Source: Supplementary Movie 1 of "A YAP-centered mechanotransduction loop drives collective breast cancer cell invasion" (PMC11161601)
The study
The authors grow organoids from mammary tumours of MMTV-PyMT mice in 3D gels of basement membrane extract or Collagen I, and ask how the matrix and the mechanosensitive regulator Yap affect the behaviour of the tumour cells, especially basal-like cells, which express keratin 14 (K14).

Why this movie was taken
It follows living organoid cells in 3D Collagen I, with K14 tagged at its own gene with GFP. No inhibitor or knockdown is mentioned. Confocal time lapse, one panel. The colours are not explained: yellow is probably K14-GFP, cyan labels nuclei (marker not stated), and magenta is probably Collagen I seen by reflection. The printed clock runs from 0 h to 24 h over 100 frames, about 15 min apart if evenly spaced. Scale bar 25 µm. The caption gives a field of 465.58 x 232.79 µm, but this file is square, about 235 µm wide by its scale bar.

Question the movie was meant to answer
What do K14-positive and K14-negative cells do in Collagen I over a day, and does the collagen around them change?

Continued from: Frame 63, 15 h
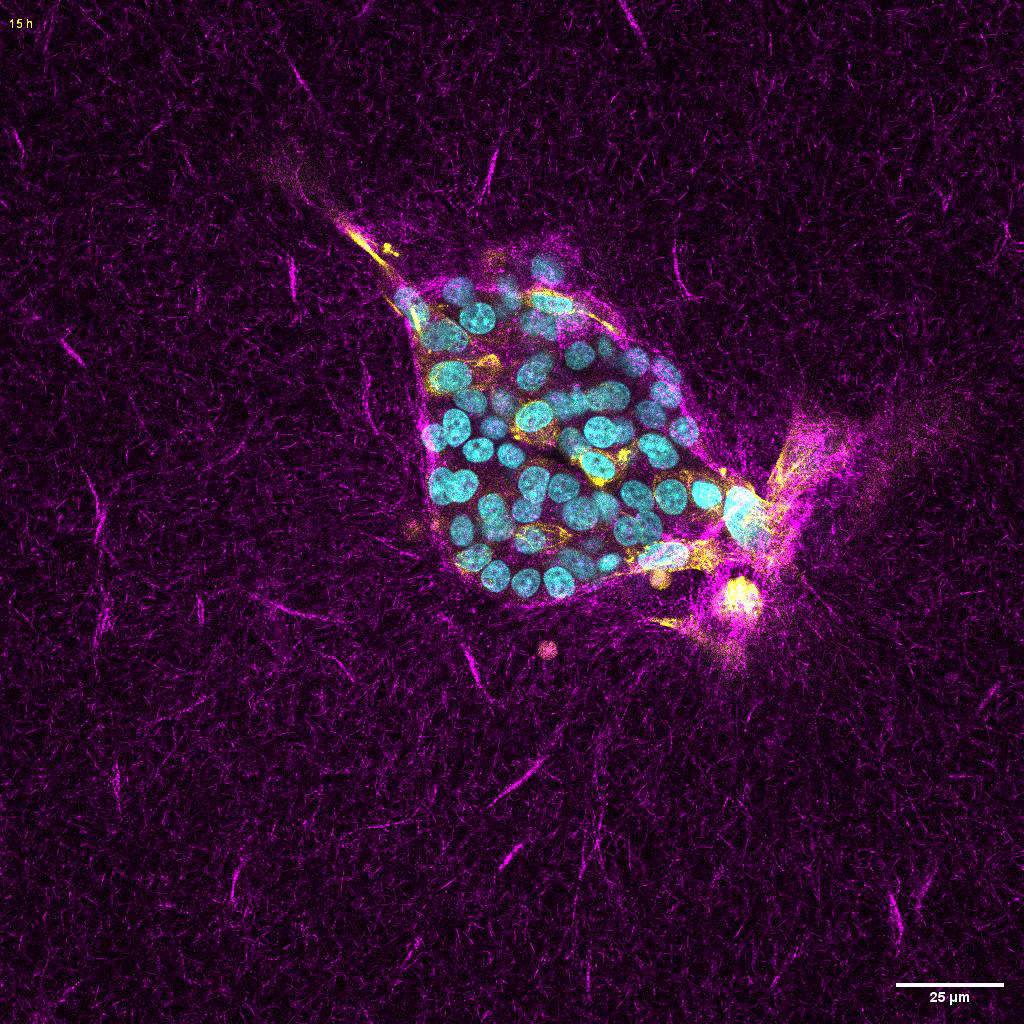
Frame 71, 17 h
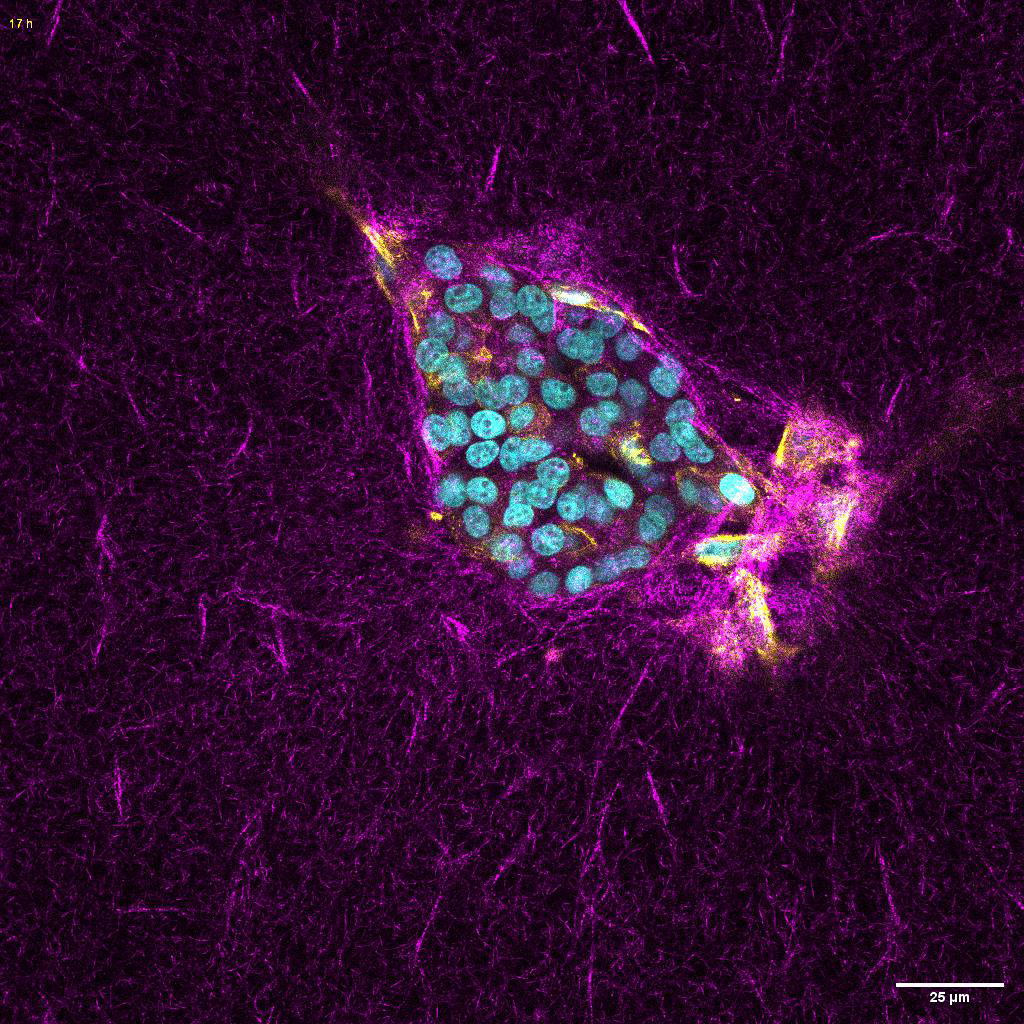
The K14-high cells at the notch are now spreading into the gel as separate bodies instead of a tight file. The cell with the unusually large nucleus travels about 20 µm outward at a fairly even pace, although its nucleus fades as it leaves the focal plane. The rounded cell elongates into a K14-rich spindle with no visible daughters, which argues against division and suggests it regained grip. The K14-positive cell at the margin follows by about 13 µm, leaving a gap in this slice, while a nucleus with only thin K14 around it moves up to the organoid's tip, probably a follower.

At the opposite corner the process does not lengthen; instead a nucleus shifts roughly 10 µm into its base, so body translocation follows probing.

Dense signal surrounds the invading cells, with fibres drawn taut back to the organoid. It also overlaps cell bodies, so some may be cell reflection rather than packed collagen. Dark pockets between the cells could be proteolysed gel or out-of-plane cells. Most K14-low cells remain packed behind.

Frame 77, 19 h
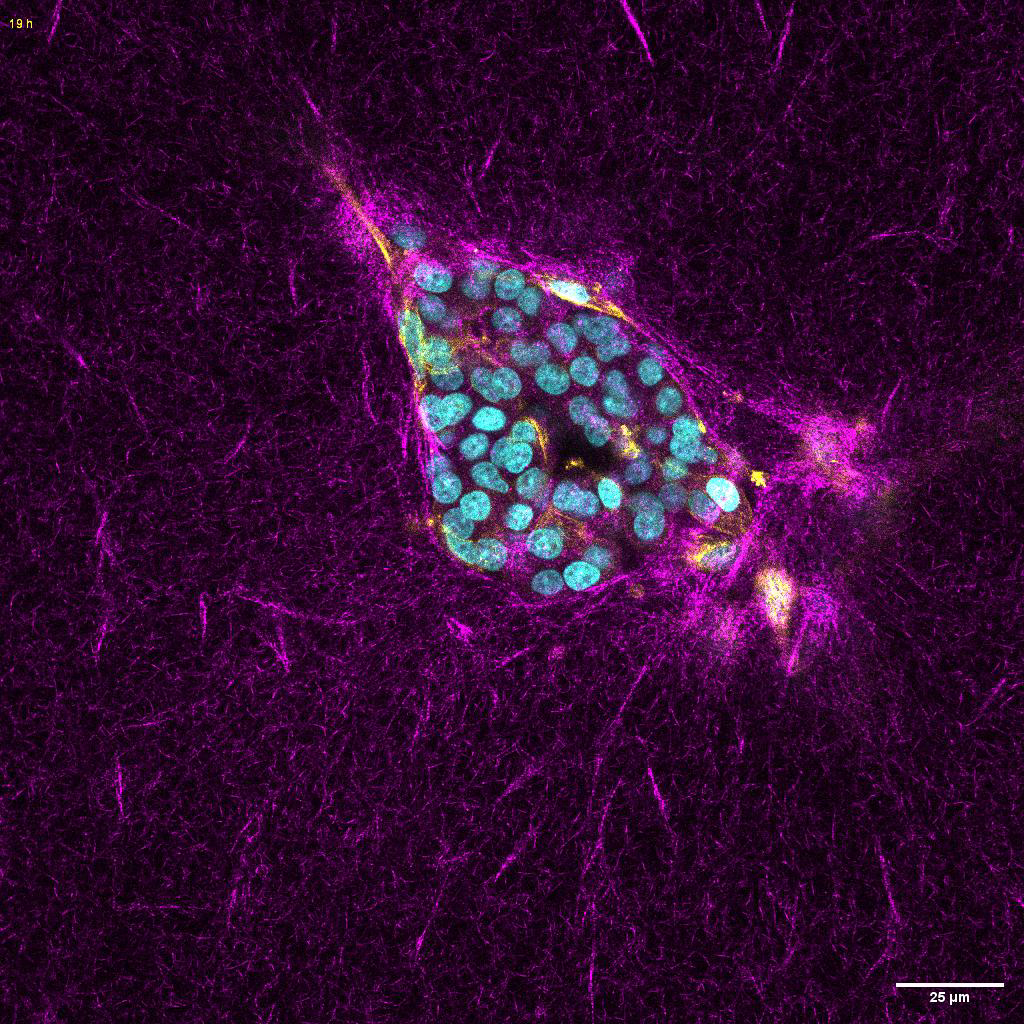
The invasion front at the notch is coming apart in this plane instead of advancing. The K14-positive cell at the margin first stretches outward until it meets the K14-rich spindle beyond it. Then the two separate: the inner cell shortens back to the organoid, while the outer one contracts from about 20 to 14 µm and stays in the gel. That order suggests a strained cell-cell contact or grip on the collagen gave way. A thin K14-rich piece at the organoid's tip also balls up, probably a torn or retracted process. The bright nucleus I called a probable follower has not followed; it sits slightly farther back. The outermost bodies fade, more likely leaving focus than dying, yet collagen tracks still span the gap.

At the opposite corner, the leading process thins and extends several micrometres along concentrated collagen, with nuclei behind it. The flattened K14-positive cell on the upper margin stays put, so high K14 alone does not make a cell invade.

Inside, a dark gap widens to about 10 µm, possibly a lumen or space left by cells leaving the plane.

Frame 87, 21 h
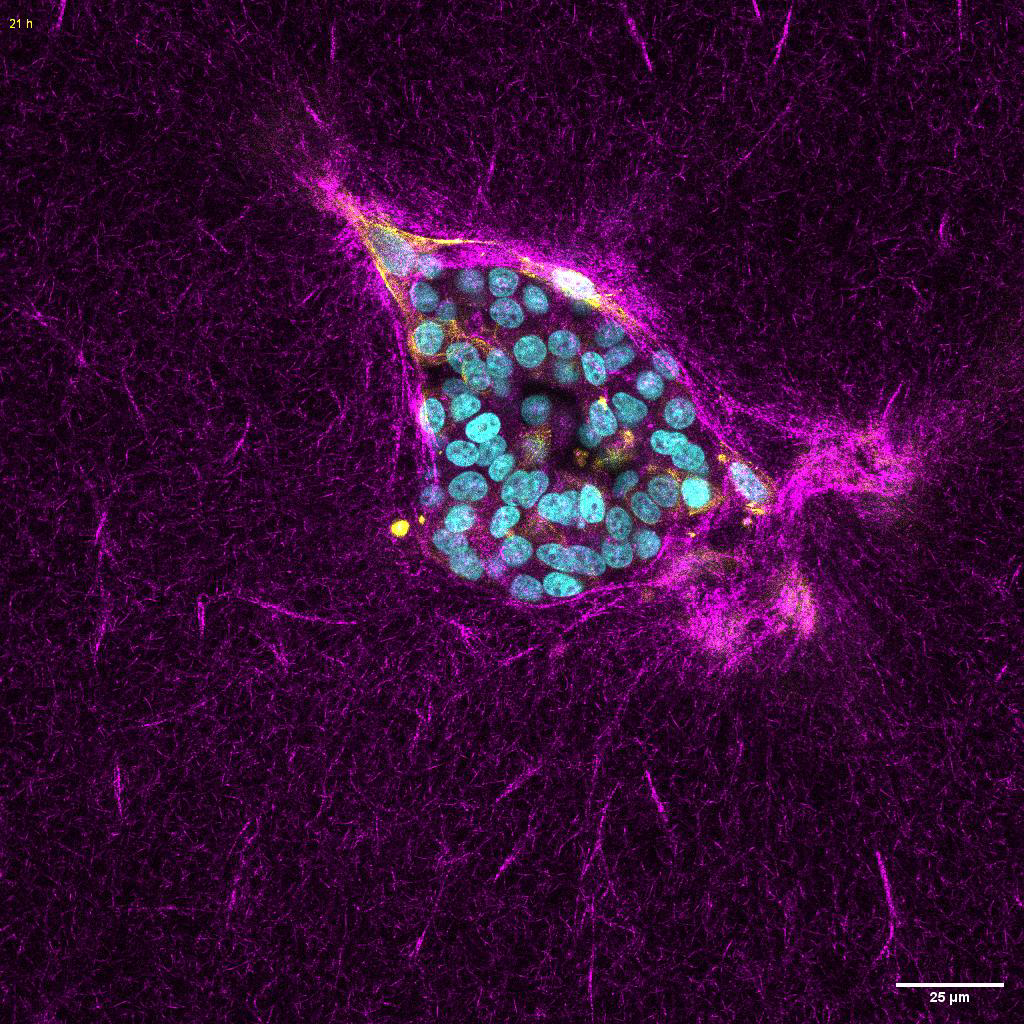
At the upper corner the basal-like cell has moved its body into the process it had been extending. A large, pale nucleus shifts about 14 µm outward over roughly the last hour, and the thin K14-rich process becomes a broad triangle with an arm reaching back along the margin toward the flattened K14-positive cell, which stays put. Dense collagen concentrates at the triangle's tip and along the upper margin. A few fibres above shift about 1 µm inward while others do not move, so continued traction is likely but no longer moves the wider gel much.

At the notch, an elongated K14-positive cell comes into clear view at the organoid's tip early, probably from another plane, then advances only about 3 µm to where the collagen cable attaches. The bright nucleus I called a probable follower instead slips inward. The two separated K14-high cells do not rejoin: apart from a small, brief approach they drift from about 18 to 24 µm apart, centre to centre, before both fade, probably leaving focus.

K14-rich bodies without nuclei, one rounded outside the lower-left margin, suggest shed fragments or dying cells. The inner gap is now broken up by nuclei, which weakens the lumen reading.

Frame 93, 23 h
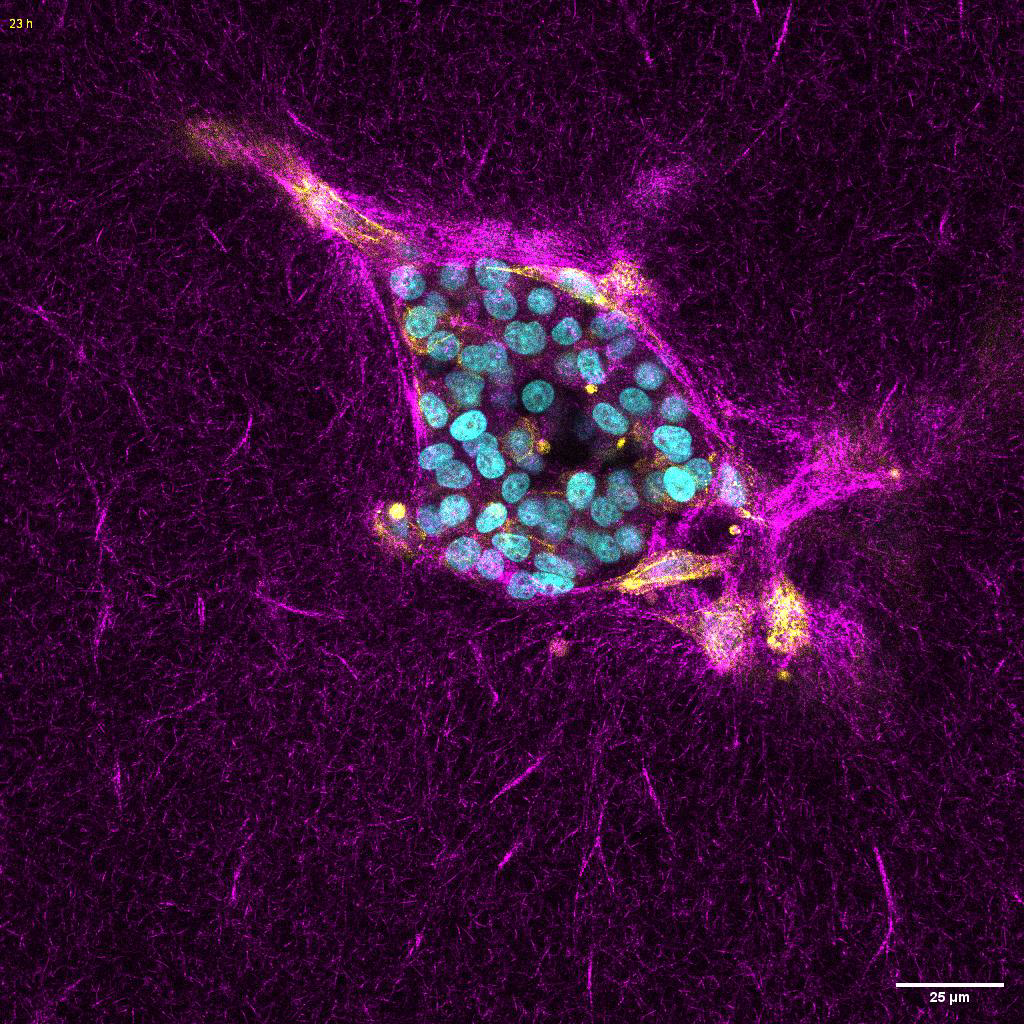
Basal-like cells now press outward at several sites, although only the one at the upper corner is seen carrying its nucleus farther out. There the K14-positive cell's nucleus elongates and travels about 13 µm into the collagen-lined track. A diffuse K14-rich extension grows ahead of it through the interval, to nearly 30 µm beyond the old tip, although its blur leaves room for another cell above or below. Squeezing along a track probably stretches the nucleus.

The flattened cell on the upper margin keeps its nucleus in place, but a K14-rich outgrowth emerges beside it and collagen gathers there. My view of it as non-invasive now looks premature, unless the outgrowth is a neighbour.

At the notch, K14 sharpens over the last half hour in the two outer bodies and in a spindle between them and the organoid. So at least some of the faded cells were out of focus, not dying. In the same last half hour, a K14-positive cell with a faint nucleus appears beside the bright fragment at the lower left. The shared timing suggests a shift of focus, so it is only a possible exit site.

K14-low nuclei stay grouped. The inner gap reopens with K14-rich debris inside, so a lumen is again possible.

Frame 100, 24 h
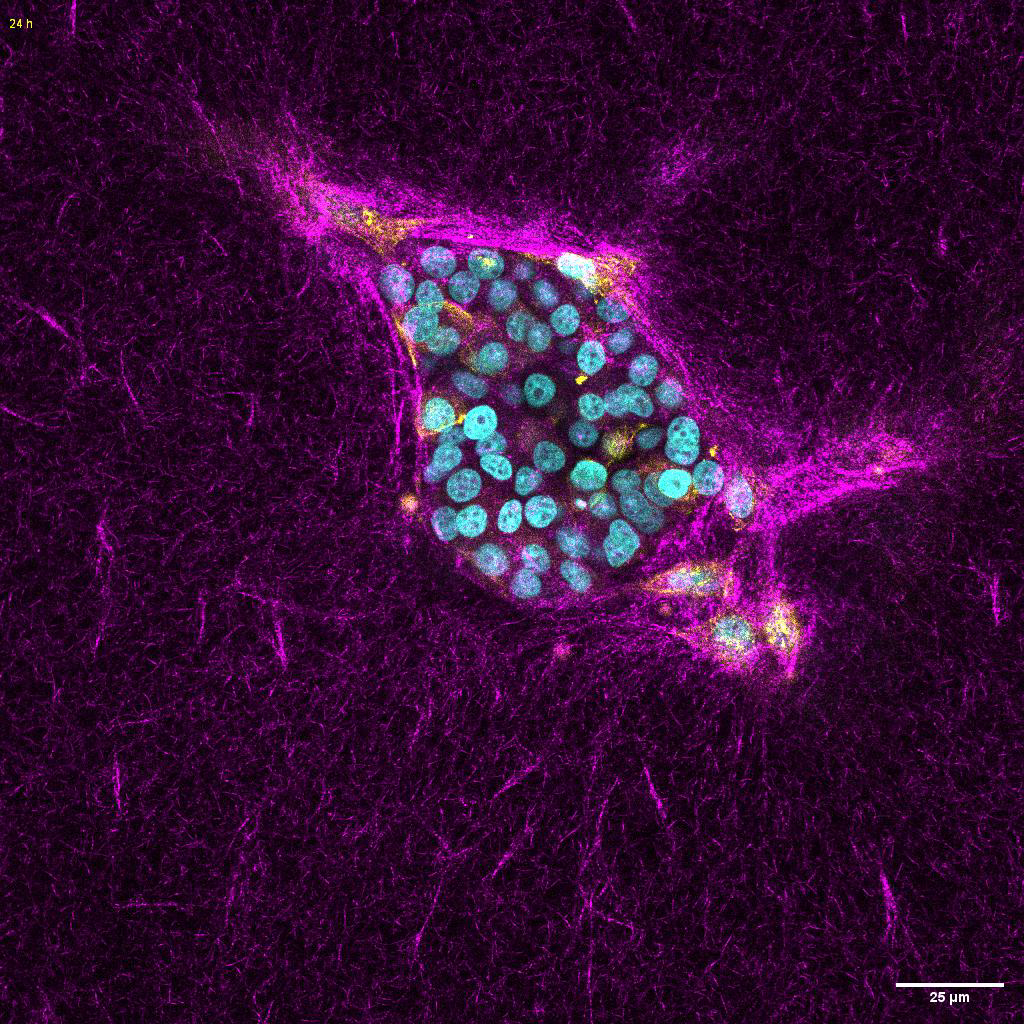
By 24 h the organoid has a packed, mostly K14-low core, with K14-high cells entering collagen at a few pulled-out sites. At the notch, the spindle moves its nucleus roughly 7 µm outward and its tail follows, closing on the two outer cells. These stay in dense collagen, one showing its nucleus clearly, so they are separate, intact cells still held near the organoid by taut fibres.

At the upper corner, the diffuse K14 extension dims to about half but does not vanish. The cell's faint nucleus stays within a few micrometres of where it was, so the cell has not withdrawn to the organoid; its front may have retracted or left focus. The collagen track persists and thickens around it. On the upper margin, the flattened cell's nucleus returns abruptly to the brightness it had around 19-20 h and keeps its elongated outline. That is better explained by refocusing than by condensation before division or death. K14-rich signal beside it persists in thickened collagen.

The possible exit site at the lower left is not confirmed: that cell disappears within about 15 min, leaving the fragment. Nuclei and a K14-positive cell fill much of the inner gap, again weakening the lumen reading.

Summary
Tumour cells in this organoid pull on Collagen I and rearrange it, and K14-high basal-like cells then move out at the sites where it gathers. At 0 h the cells form a cohesive, lobed cluster; the faint matrix there is optical. By 3 h fibres near the organoid point more strongly toward the margin, including K14-low stretches, probably because actomyosin pulls them through integrins. By about 7 h the lobes have fused and the first K14-rich processes probe the gel; most of the measurable inward shift of the wider gel is over by then. Between about 8 and 13 h cell bodies follow, and at 13 h a file of K14-rich cells extends from the notch into dense collagen. The file loosens by 17 h, and at 19 h a K14-high body sits apart in the gel. At the opposite corner a long process comes first and nuclei follow between about 15 and 23 h. By 24 h a packed, mostly K14-low core is drawn out at a few corners, joined by aligned collagen. Grip, traction and alignment probably reinforce one another; in other mammary tumour organoids, leader cells protrude along aligned collagen and exert more traction than followers (PMC10760762).

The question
The movie answers partly. K14-high cells change shape, extend processes and carry their nuclei into the gel (13, 19 and 24 h), while most K14-low cells stay packed, though mobile, inside. The division of labour is not absolute: a nucleus with little K14 around it moves to the notch margin at 9-10 h, the flattened K14-high cell on the upper margin hardly moves its nucleus, and a weakly K14-positive cell sits where the notch cable attaches at 24 h. The collagen clearly changes. Radial order near the organoid is already faint at 0 h and strongest around 3 h; later the fibres closest to the cells run along the margin instead, and dense cables and margin-hugging bundles dominate at 13–24 h. One optical slice cannot show whether cells switched K14 on, whether K14 is needed to invade, or which cells did most of the pulling.

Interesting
First, invasion concentrates at a few corners, and collagen runs along the margins between them. Early traction may select sites and the bundles elsewhere may restrain cells. The pattern is clear, the cause a guess. Laser-cutting a cable, or blocking myosin or collagen crosslinking, would test it.

Second, the invading file breaks apart. Two K14-high cells lose contact by 19 h and are about 24 µm apart by 21 h, yet neither travels away: at 24 h K14-high cells still lie close to the organoid in taut collagen. Collagen may couple the cells mechanically after their contacts are lost. I am fairly sure of the separation, less so of the coupling, because cells leave focus. Volumetric imaging with a membrane and E-cadherin label would help.

Third, the organoid's cross-section grows by about half and its count of visible nuclei also rises between 3 and 24 h, although no division was clearly seen. Proliferation, flattening under traction or a shifted optical plane could explain this. I am confident only of the in-plane change. Whole-volume nuclear tracking with and without a cell-cycle blocker would separate these.

